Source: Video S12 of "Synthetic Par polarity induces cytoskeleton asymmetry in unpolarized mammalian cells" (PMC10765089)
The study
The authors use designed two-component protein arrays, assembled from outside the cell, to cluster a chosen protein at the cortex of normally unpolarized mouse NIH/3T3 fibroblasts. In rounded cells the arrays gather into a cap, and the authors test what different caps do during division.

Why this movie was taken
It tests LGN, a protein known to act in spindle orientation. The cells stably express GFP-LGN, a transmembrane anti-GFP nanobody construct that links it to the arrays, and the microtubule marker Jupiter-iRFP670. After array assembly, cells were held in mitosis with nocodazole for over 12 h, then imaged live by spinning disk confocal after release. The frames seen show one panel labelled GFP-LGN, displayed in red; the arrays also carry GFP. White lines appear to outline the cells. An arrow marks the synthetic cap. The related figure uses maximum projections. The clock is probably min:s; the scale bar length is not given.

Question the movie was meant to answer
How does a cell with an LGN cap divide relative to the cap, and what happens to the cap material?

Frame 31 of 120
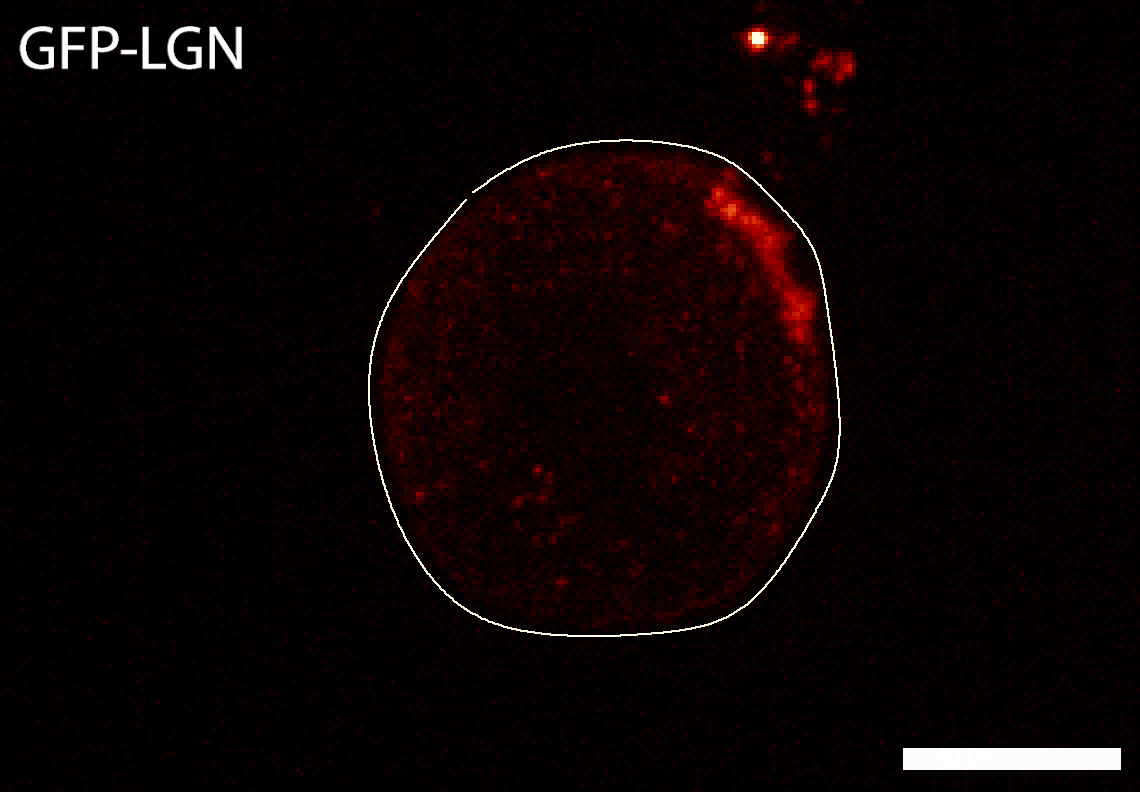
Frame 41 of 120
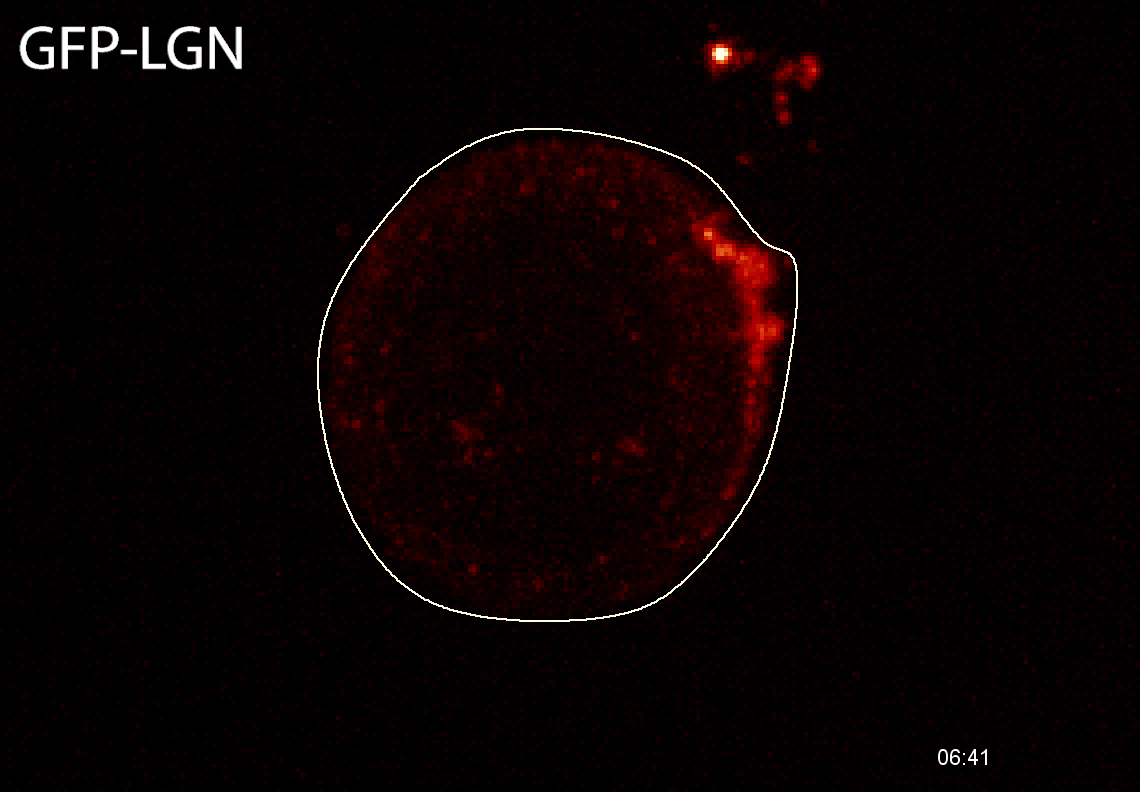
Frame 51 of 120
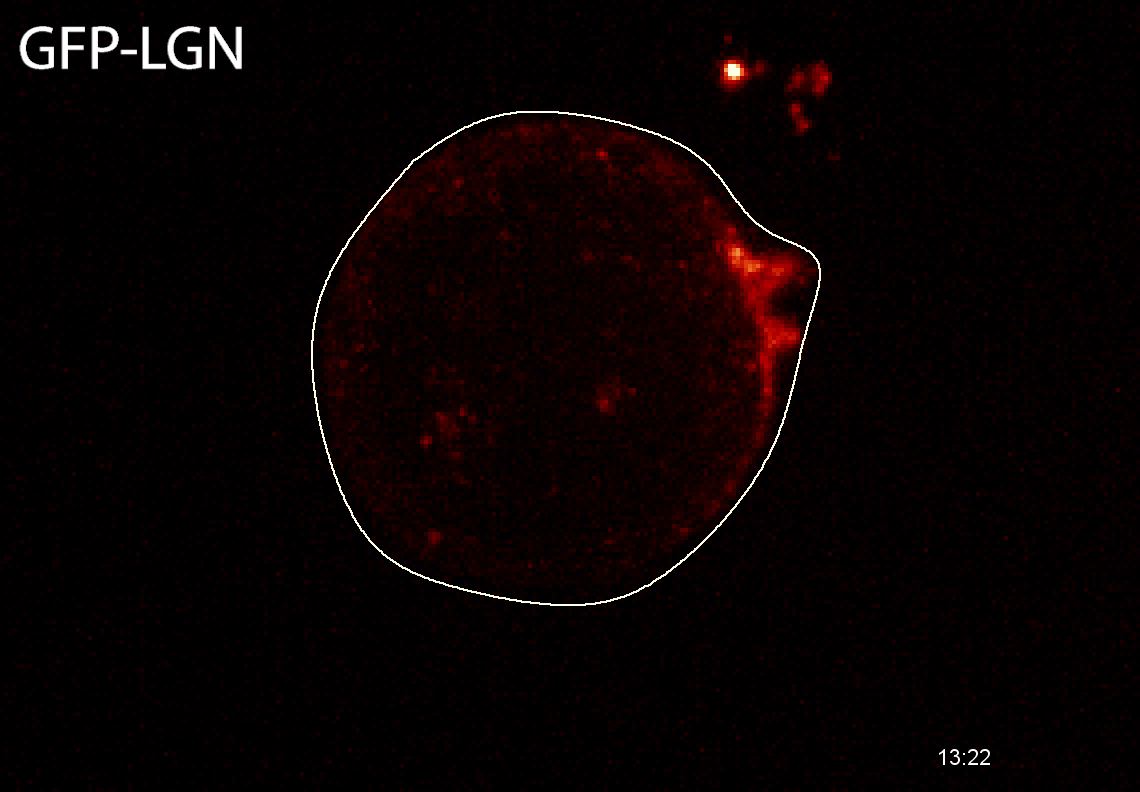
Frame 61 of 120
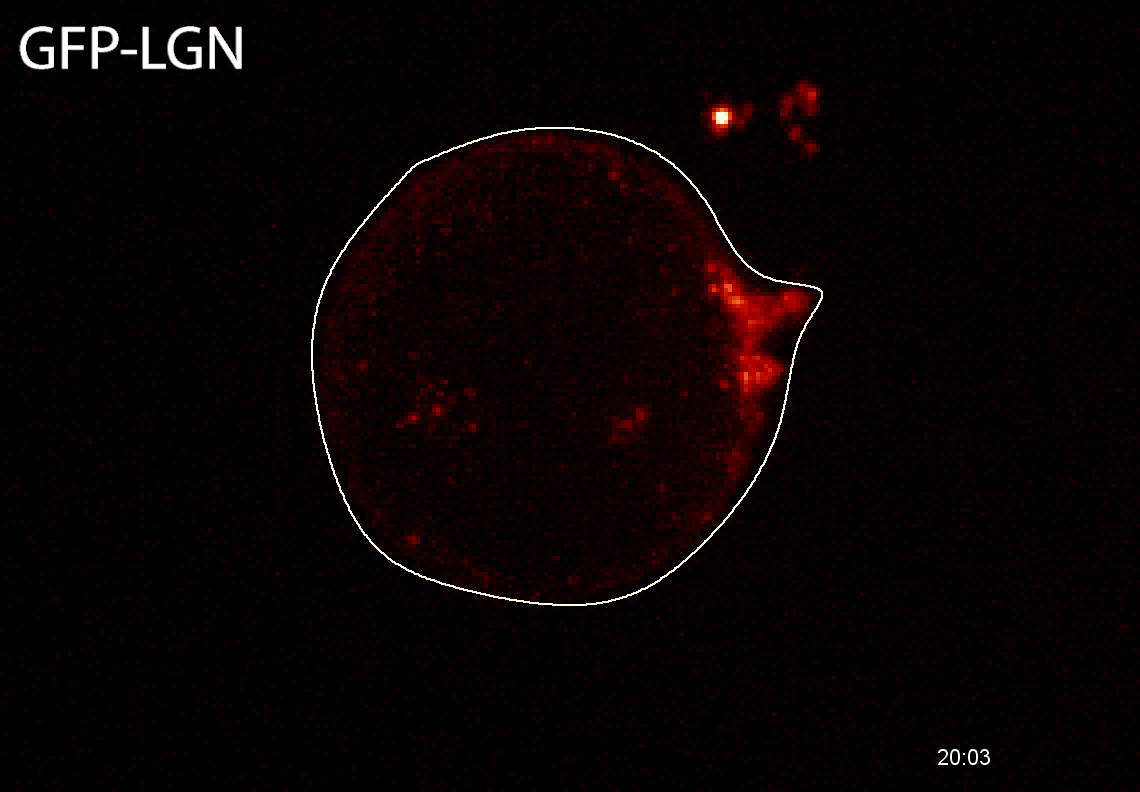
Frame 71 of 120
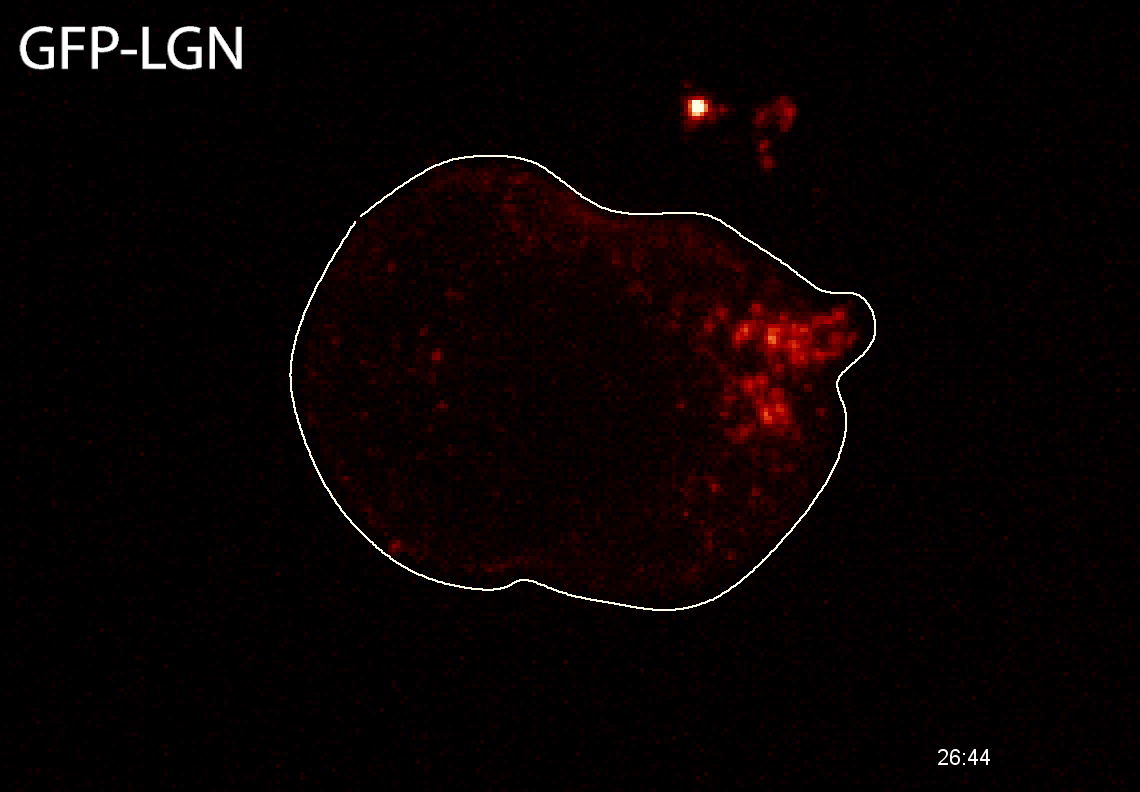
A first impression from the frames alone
The cap folds into two prongs and a growing point before the furrow appears. The frames show a smooth arc becoming two prongs flanking a dim pocket, then a sharp tip by 20:03 that is rounded at 26:44 and gone at 33:25. By eye, the straight-line span of the brightest part shrinks somewhat while the bright material bends out of the arc and its summed signal is reported unchanged. Inference: a stiff array sheet bonded to a contracting cortex could buckle, which would make an engineered cap mechanically active as well as a biochemical cue. A second reading reverses the direction: the material between the prongs is being held or pulled inward by LGN-recruited dynein while weakened membrane bulges around it. A bleb or an outside tether also remains possible. The companion Par6, aPKC and mInsc cells are reported without such a point, a hint of LGN dependence from single cells.

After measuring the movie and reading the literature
Capped cell surface pokes outward before division
In one dividing cell the patch of artificial protein clusters rises into two outward bumps, one growing to a point before the cell pinches, but a cell with an inert patch also bulges there, so an ordinary surface protrusion carrying clusters is more likely than a folding sheet, although the cause was not tested.

Untested first: the cause of the shape. There is no membrane or actin channel, no z-stack, one LGN cell and six images 6:41 apart.

The shape change itself is real. At 0:00 the cap is a smooth band. At 6:41 two low prongs stand out; at 13:22 they are taller; by 20:03 the upper one is a sharp point. At 26:44, when the furrow is first visible, it is a rounded knob, and at 33:25 the cap has scattered into dots. The prongs are in the GFP, not only in the drawn line. Cap-side outline excursion is 0.066, 0.084, 0.149 and 0.193 of the radius, against 0.047 to 0.069 elsewhere on the cell, so the outline alone shows the change only from 13:22.

The proposed mechanics are not supported. The span of the cap is 189, 214, 186 and 141 pixels: shorter at 20:03, as the first reader said, but not when prongs appear. The authors describe fluid caps of separate arrays, and Fig 1D renders an LGN cap as separate patches. For inward pulling, the inner edge of the band lies deeper at 20:03 than at 13:22, but about as deep as at 0:00. Neither rival is excluded.

LGN dependence is also unsupported. The one inert-cap movie, S6, bulges at the cap with two knobs at 0:00, 0.112 radius against 0.028 elsewhere. Against my reading, that is a single image, its bulge is smaller and blunter, other inert cells in Figs 4A and S2J have smooth caps, and S8, S9 and S11 show no clear bulge. In S10 a mild bulge lines up with a fibre of arrays, but its elongated outline defeats the measure. The sharp tip is seen in 1 of 6 movies and a clear cap bulge in 2 of 6.

The best reading, by inference (about 60%), is an ordinary mitotic protrusion, bleb-like or the root of a retraction fibre, with arrays on its surface. Dim signal between the prongs fits this, though blur contributes. No fibre is visible at the S12 tip.

The source paper pictures the pointed cap in Fig 4G, apparently the same cell flipped, without comment; its text concerns orientation and inheritance. Figs 5 and S9 show fixed later stages. My limited searches found no report of this exact event. What is left is a technical question: do caps of any composition promote bulges? Two of six single cells cannot answer it.

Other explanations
(1) Stiff sheet buckling over contracting cortex, about 13%. For: signal roughly constant while the span is shorter at 20:03, and the point is then sharpest. Against: prongs appear at 6:41 with no shortening; the paper calls the caps quite fluid, arrays changing neighbours and unable to fuse; the LGN cap in Fig 1D is rendered as separate patches. Contour length and contractility untested. (2) LGN/dynein holding or pulling the pocket inward, about 10%. For: LGN caps orient the spindle; the inner edge of the band lies about 34-47 px inside the fitted edge at 13:22 and 47-61 px at 20:03. Against: it was already 41-59 px inside at 0:00 before any prongs, fit scatter is 3-7 px, and an inert cap bulges. Not excluded. (3) Outside tether or nearby debris pulling the tip, about 10%: no link visible, debris not tracked. (4) Rotation or projection bringing an existing bump into profile, about 7%: not testable without z. (5) Outline drawing artefact: rejected, the prongs are in the GFP.

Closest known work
Opened: PMC10765089 (source) is nearest: the same cell and pointed cap are pictured; fluid caps and altered membrane order are reported; left as new is only the time course of the point and its comparison with the inert control. PMC7521479 (opened, passages only): LGN, cortex and retraction fibres in spindle orientation; no engineered caps or cap deformation in the passages read. From search abstracts only, not opened: PMC4910015 (membrane domains and LGN at retraction-fibre roots; endogenous), PMC6037482 (light-targeted NuMA clusters pull spindles), PMC6056535 and PMC5709380 (blebbing with weak cortex attachment), PMC9704533 (protein crowding shapes membranes).

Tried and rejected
First segmentation failed, redone. Numeric edge deviations in a check were disturbed by the outline mask and are not used; checks replace them. A check was truncated, so the cross-movie outline measure was rerun. A base-line invagination test gave a shift of about the same size as the 0:00 range, so it neither shows nor excludes a small pull. The circle measure fails on the elongated S10 cell. LGN dependence is unsupported: the inert S6 cell bulges, but with one cell per condition a difference in size or frequency is not excluded. Debris was not tracked.

